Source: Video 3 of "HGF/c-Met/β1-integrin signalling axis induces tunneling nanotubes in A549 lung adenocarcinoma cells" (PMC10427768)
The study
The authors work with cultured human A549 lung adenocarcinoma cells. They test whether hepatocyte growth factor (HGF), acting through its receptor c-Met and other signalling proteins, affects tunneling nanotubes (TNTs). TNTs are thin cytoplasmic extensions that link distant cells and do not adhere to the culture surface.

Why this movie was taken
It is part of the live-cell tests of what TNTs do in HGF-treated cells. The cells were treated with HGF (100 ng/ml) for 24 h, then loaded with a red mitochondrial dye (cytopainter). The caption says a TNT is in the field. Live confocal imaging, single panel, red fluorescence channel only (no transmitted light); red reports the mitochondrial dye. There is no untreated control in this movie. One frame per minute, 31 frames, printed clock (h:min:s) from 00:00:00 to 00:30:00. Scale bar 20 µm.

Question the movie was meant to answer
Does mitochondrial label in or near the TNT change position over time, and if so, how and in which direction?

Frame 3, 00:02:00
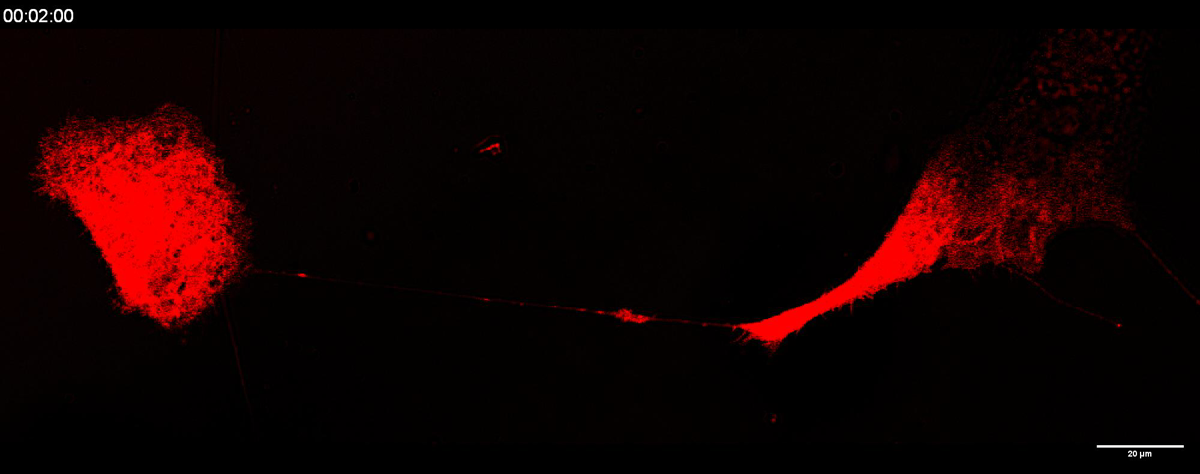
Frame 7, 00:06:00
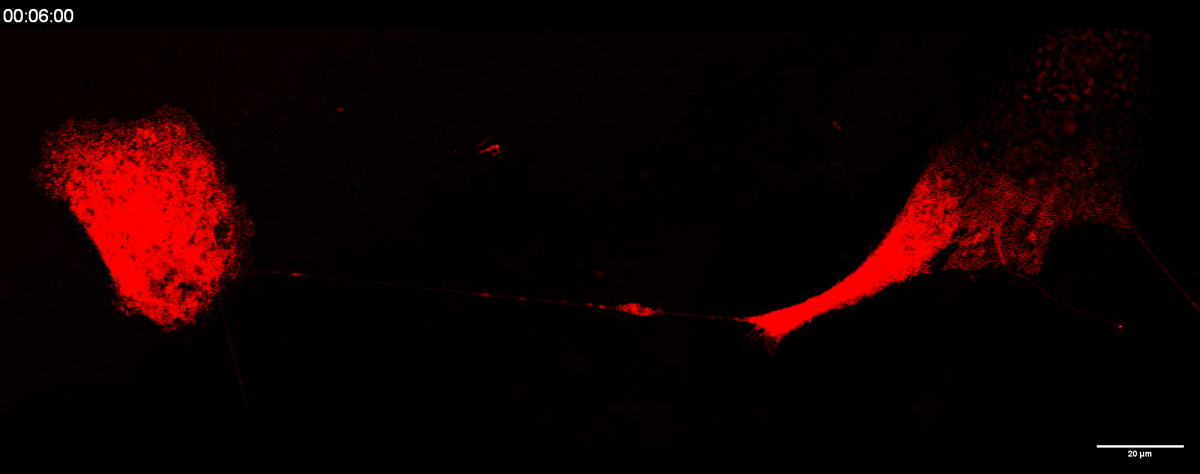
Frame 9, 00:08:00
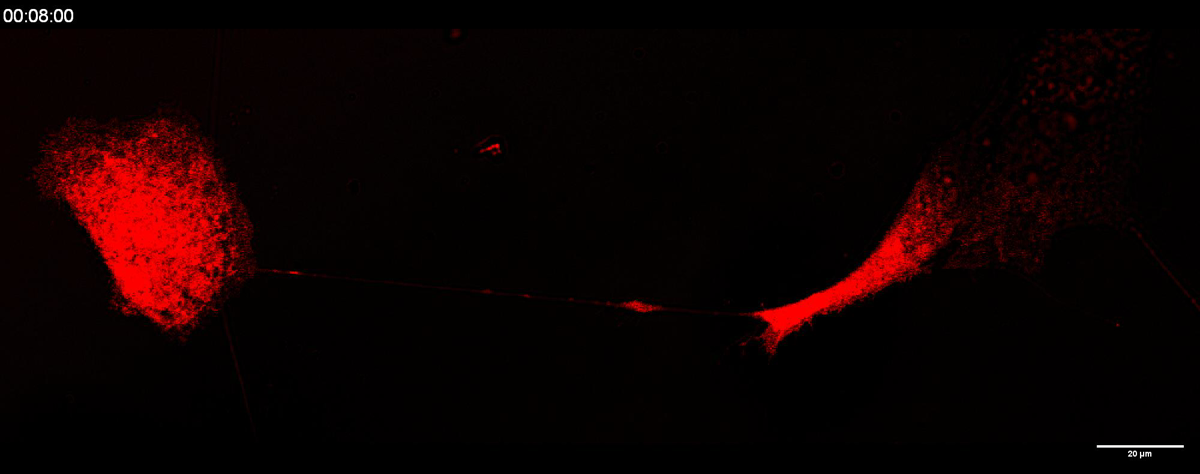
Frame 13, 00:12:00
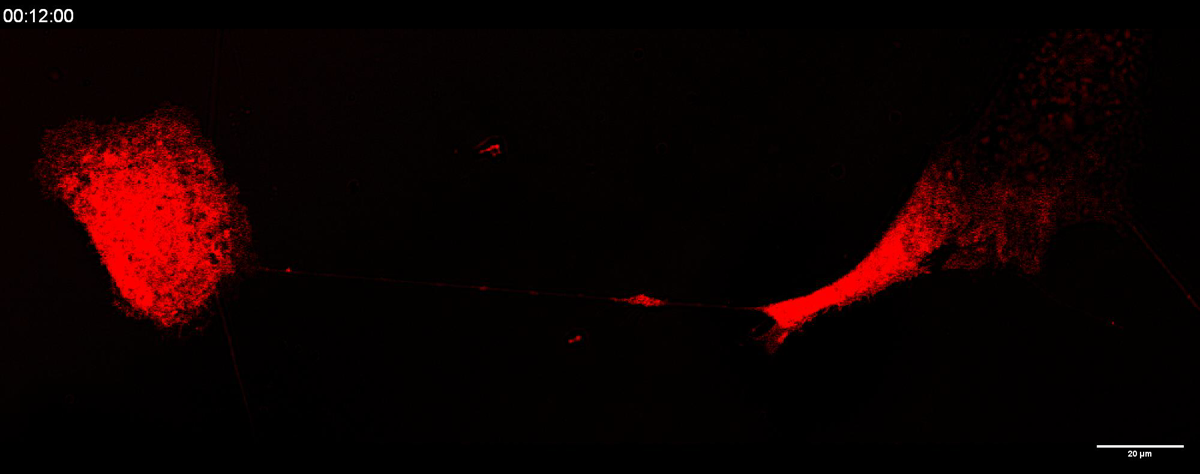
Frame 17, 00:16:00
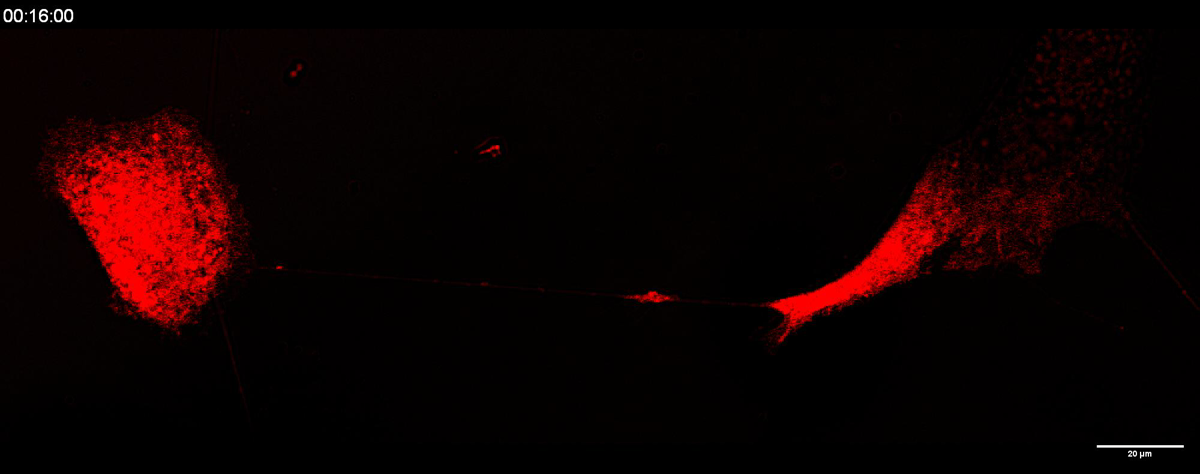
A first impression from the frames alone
A travelling swelling gathers beads from behind and trails fibres that appear fixed to the substrate. Seen: the bulge moves about 12 µm toward the large cell, changes outline between spindle and peaked shapes, and absorbs spots that trailed it into a shoulder by about 14 min. Faint fibres slant back from its underside, and their outer ends stay put as it leaves. Established: TNTs are defined as not adhering to the substrate, whereas retraction fibres mark old adhesions. Inference: the bulge may be a membrane swelling packed with organelles, a fragment of cell edge stranded as the cells separated and now being reeled in, or a small motile body using the strand as a track. The strand may thus be partly a retraction-derived bridge rather than a TNT along its whole length.

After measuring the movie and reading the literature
A sliding bridge swelling leaves anchored trailing threads
In one recording of one thin bridge between two lung cancer cells, a dye-filled swelling slides about 12 micrometres toward one cell, takes up two small beads from behind, and draws out fine side threads, of which at least two have far ends that stay in place, suggesting but not proving that the bridge is tethered to the dish there.

Two limits come first. This is one swelling on one bridge in one recording. No available file can test adhesion or origin: there is no z-stack or adhesion marker here, and the strand's formation was not filmed.

Two A549 cells are joined by a thin strand, which carries a dye-filled swelling about 30 µm from the large cell. What the reader saw is right. From frame 3 to 31 the swelling moves 12.1 µm toward the large cell, with speck drift of at most about 2 px (0.5 µm); frames 1-2 are shifted and ignored. Two of three trailing beads followed run into its rear shoulder by about 13-16 min; the third moves faster than the swelling but has not arrived at the end. The outline moves in transmitted light too.

The fibres are real: Video 2, the same recording, shows them in transmitted light. The clearest outer end stayed within 3 px in 7 of 8 time bins over 22 min while the swelling moved about 10 µm. A second was fixed in 4 of 4 bins over 11 min, then lost. A third is fixed only by eye, and the detector scattered there and also fired in blank areas. The fibres lengthen as the swelling leaves, as retraction fibres do, and the receding tip of the large cell has similar ones.

What the reader inferred is partly supported. Fixed ends suggest tethering to the glass, but that is untested. Against a wholly adherent strand, it sweeps sideways by 5.5 µm. Against simple towing, one fibre's inner end stalls while the swelling goes on and beads outrun it. In Video 1 a swelling travels with no such fibres. For frames 8-23 the swelling keeps a steady distance to the receding neck and nears it only later. Filopodia that stuck at their tips remain possible.

For the movie's own question: of four beads tracked outside the swelling, one moves 11.5 µm to the small cell, and three move 2.5 to 18.4 µm the other way. "Unidirectional" describes the bead marked in Fig 3B, not this whole strand.

The paper shows the swelling in Fig 3B without remark and calls its TNTs non-adherent from z-stacks. The nearest paper opened, PMC4476149, reports mid-strand anchor points, moving nodules and likeness to retraction fibres; PMC5455910 shows anchored lumps on pillars. What remains new is a moving swelling drawing out its own fixed-ended fibres, seen once. I rate it a new case of a known kind.

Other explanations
1. Hovering TNT with a motor-driven varicosity that puts out filopodia whose tips stick: about 25%. For: faster beads behind, V1 swelling without fibres, bending fibres. Against: measured outer ends do not extend with time.
2. Passive stretch or shear of the strand carrying everything: about 12% as the sole cause. For: left and right beads diverge as the neck recedes. Against: beads catch up with the bulge, which uniform stretch does not give.
3. Independent motile body (cytoplast) using the strand as a track: about 6%. For: own fibres, shape changes. Against: no leading lamella; fibres trail only.
4. Artefact: under 2% for the motion and fibres. Drift is at most about 2 px from frame 3 and fibres appear in transmitted light. Brightness is affected by saturation and bleaching, so none is claimed from intensity.
5. Only dye moving in a stationary bulge: rejected, the transmitted-light outline moves too.

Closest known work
Nearest: PMC4476149 (opened by passages; its figure and movies not seen): endothelial TNTs under tension; an anchor point in the middle of a TNT, on the substrate or another cell, detaches and the TNT straightens; granules or nodules move along TNTs; authors liken TNTs to retraction fibres and cite rearward flow of nodules in mitotic cells. Same: mid-strand anchoring, moving nodules, kinship with retraction fibres. What is left as new: a swelling that moves along the bridge, takes up beads and draws out its own fixed-ended fibres; not mentioned in the passages read.
PMC5455910 (opened): nanotubes anchor on raised micropillars with sheet or lump-like structures. Differs: static SEM, raised posts.
PMC7226329 (opened): review; TNTs form by outgrowth or by dislodgement of attached cells.
PMC10711657 (opened): separates actin-driven TNTs from dislodgement by micropatterning.
PMC9806176 (opened): counts only TNTs without substrate attachment. PMC3124493 (opened): no matching passage.
PMC9950420 (title and abstract only): swellings on retraction fibres mature into migrasomes; the swelling here is about 8 µm long, larger than a typical migrasome (established knowledge).

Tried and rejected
Frame 1-2 displacement discarded as a stage/focus shift. A fixed-column ridge tracer lost most fibres because they rotate; replaced by ridge components on drift-corrected averages, which also gave 1-2 blank components per bin. Intensity measures dropped because of saturation and bleaching. The idea that the left fibre's inner end moves with one bead throughout failed: it stalls near x 640 (by eye). The track of the leading bead (x 704) was not used because it may swap beads. A generalisation to TNTs in these cells was dropped: n = 1.

